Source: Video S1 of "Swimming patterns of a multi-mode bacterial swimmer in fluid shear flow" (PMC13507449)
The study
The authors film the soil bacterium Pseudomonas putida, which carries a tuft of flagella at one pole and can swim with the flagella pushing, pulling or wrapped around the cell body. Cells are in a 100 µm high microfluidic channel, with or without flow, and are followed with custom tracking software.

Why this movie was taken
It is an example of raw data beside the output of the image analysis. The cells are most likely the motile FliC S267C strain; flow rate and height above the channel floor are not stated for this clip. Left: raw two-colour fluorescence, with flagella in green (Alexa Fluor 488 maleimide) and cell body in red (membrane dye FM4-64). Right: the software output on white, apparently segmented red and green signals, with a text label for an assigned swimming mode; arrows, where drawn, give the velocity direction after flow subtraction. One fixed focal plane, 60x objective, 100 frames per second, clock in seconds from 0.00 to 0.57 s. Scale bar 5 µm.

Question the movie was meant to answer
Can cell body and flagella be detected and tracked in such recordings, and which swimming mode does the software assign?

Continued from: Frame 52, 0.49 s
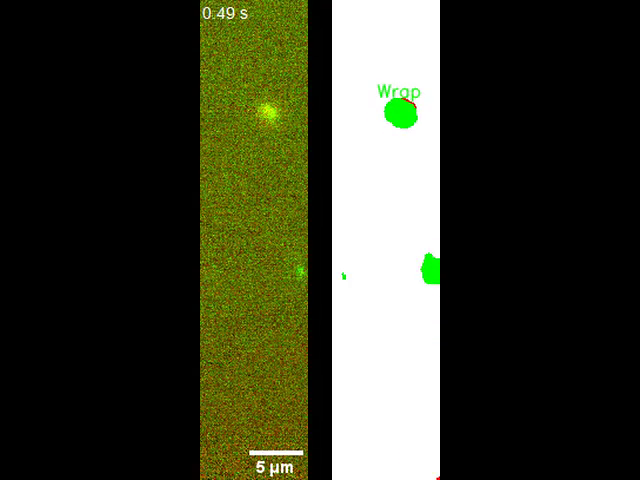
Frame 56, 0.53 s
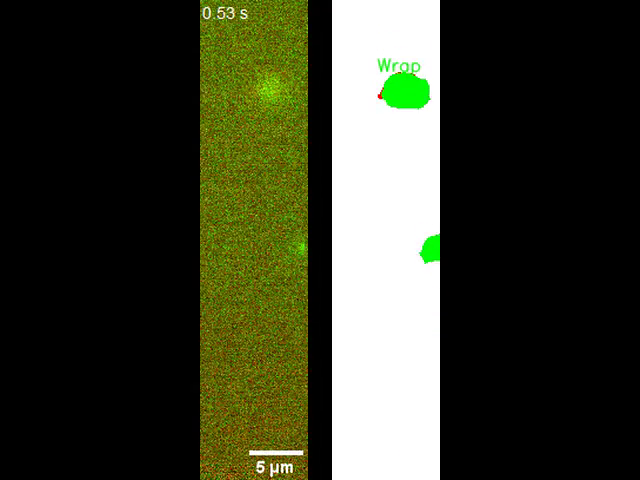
The leading cell is leaving the focal plane, because its merged spot spreads and dims. The FM4-64 signal goes first: its peak falls by more than half between 0.49 and 0.53 s and its width grows toward 3 µm, while its total stays about the same. That is defocus, not bleaching of the membrane dye. The flagellin signal stays compact until 0.52 s and spreads by 0.53 s, when the segmented patch is about 4 to 5 µm wide. No strand leaves the body in the raw flagellin label, so the filaments are not seen to open out, and the brief extensions in the software output at 0.50 and 0.51 s have no clear raw counterpart.

A tipped cell with its body farther from focus than its tuft could lose the membrane signal first. However, a cell called wrap in the study's companion clip also shows membrane signal more blurred than flagellin when out of focus, so the order may be optical and does not argue for or against wrapping. The software's wrap call persists without further support.

The cell advances about 2.1 µm in 0.04 s, near 53 µm/s, the same as the second tuft, so its earlier excess has gone. Flow alone could explain this in-plane motion. A cell swimming along the optical axis would also leave focus without gaining in-plane speed, but drift in height could do the same.

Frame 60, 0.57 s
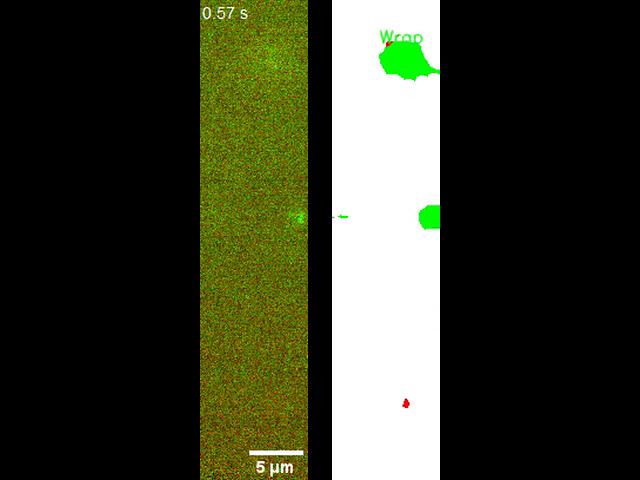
The leading cell has almost certainly moved out of the focal plane. Its flagellin label spreads and fades steadily until it barely rises above background at 0.57 s, while the second cell's tuft stays compact and clear. A general loss of illumination is therefore unlikely. Upward or downward swimming, drift or continued tipping could each carry the cell out of focus.

FM4-64 appears in the software output only as slivers around the flagellar patch, but the flagellar mask is drawn over the body mask, which probably hides the rest. In the raw signal the membrane label is still present as a broad, faint blur. It no longer gives a body outline, and coils are not resolved, so the persisting wrap call has little independent support. The side prong at 0.57 s has no clear raw counterpart, so it does not show unwrapping.

Both cells advance about 2.9 µm in 0.04 s, in the low 70s of µm/s, faster than over the last interval by a similar amount. This shared change points to the flow rather than the motors, and makes small changes in one cell's downstream speed less secure as evidence of thrust. It does not touch the sideways drift seen during pushing, which flow along the channel cannot cause. The body of the second cell remains unseen.

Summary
*Pseudomonas putida* swims by turning a tuft of helical flagella at one pole. Other work shows that motor direction and filament shape make the tuft push, pull or wrap around the body. Here one cell enters by 0.06 s, body first with its tuft trailing. It travels near 105 µm/s, including a sideways drift of about 23 µm/s that flow along the channel cannot supply. A defocused neighbour drifts near 57 µm/s; subtracting that leaves roughly 50 µm/s close to the cell's own axis, as expected of a pusher. At about 0.20 s the sideways drift stops and the cell slows to about 57 µm/s, so the motors have probably paused. The tuft splays from 0.23 s and regathers by 0.27 s. From 0.30 to 0.41 s the cell rotates toward the channel axis, from about 41° to 12°, without clear pulling. Between 0.41 and 0.43 s the body stands nearly end-on and the tuft comes to lie over it, possibly wrapped. The cell then blurs and has almost left focus by 0.57 s. A second cell shows only its tuft.

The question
The movie answers this partly. Body and flagella can be detected and tracked: they are separate from 0.11 to about 0.41 s, although outlines fluctuate. The defocused neighbour is caught only as flickering patches, and once the labels merge the flagellar mask hides the body mask. The software assigns push from 0.06 to 0.23 s, passive from 0.24 s, pull from 0.30 s and wrap from 0.44 s to the end. Tuft position and oblique motion strongly support push. Lost sideways drift supports passive, but it starts near 0.20 s, about 40 ms before the label changes. Pull lacks independent support: the body's small sideways shift comes mostly from rotation, and the cell does not clearly lag behind the second tuft. Wrap is unproven, because the body is end-on and coils are never resolved. Without visible flow-subtracted velocities, and with heights unknown, no call can be fully verified.

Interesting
First, thrust seems to fail some 30 ms before the tuft splays. Motors may stop first and the unloaded bundle then loosen, as reported for longer motor stops in this species (PMC5711944). Confidence is moderate for the order and low for the cause, from one cell and dim label. Brighter, faster imaging of many switches, with and without flow, could test this.

Second, body and tuft tilt against each other at 0.18 to 0.19 s, at 0.30 s and from 0.34 to 0.36 s. Flexible hooks could allow this wobble as the body counter-rotates. The opposite tilts recur, so confidence is moderate that they are real, but low for the mechanism, since 10 ms sampling is coarse. Filming at around 1,000 frames per second, or stiffening the hooks, would test it.

Third, the body upends within about 20 ms, faster than shear alone would probably turn a cell unless it is within a few micrometres of the floor. A bundle bending at its base as it wraps could swing the body. Confidence is low, because active tipping could look similar. Three-dimensional imaging would separate them, and non-motile labelled cells would show how fast flow alone tips a cell.

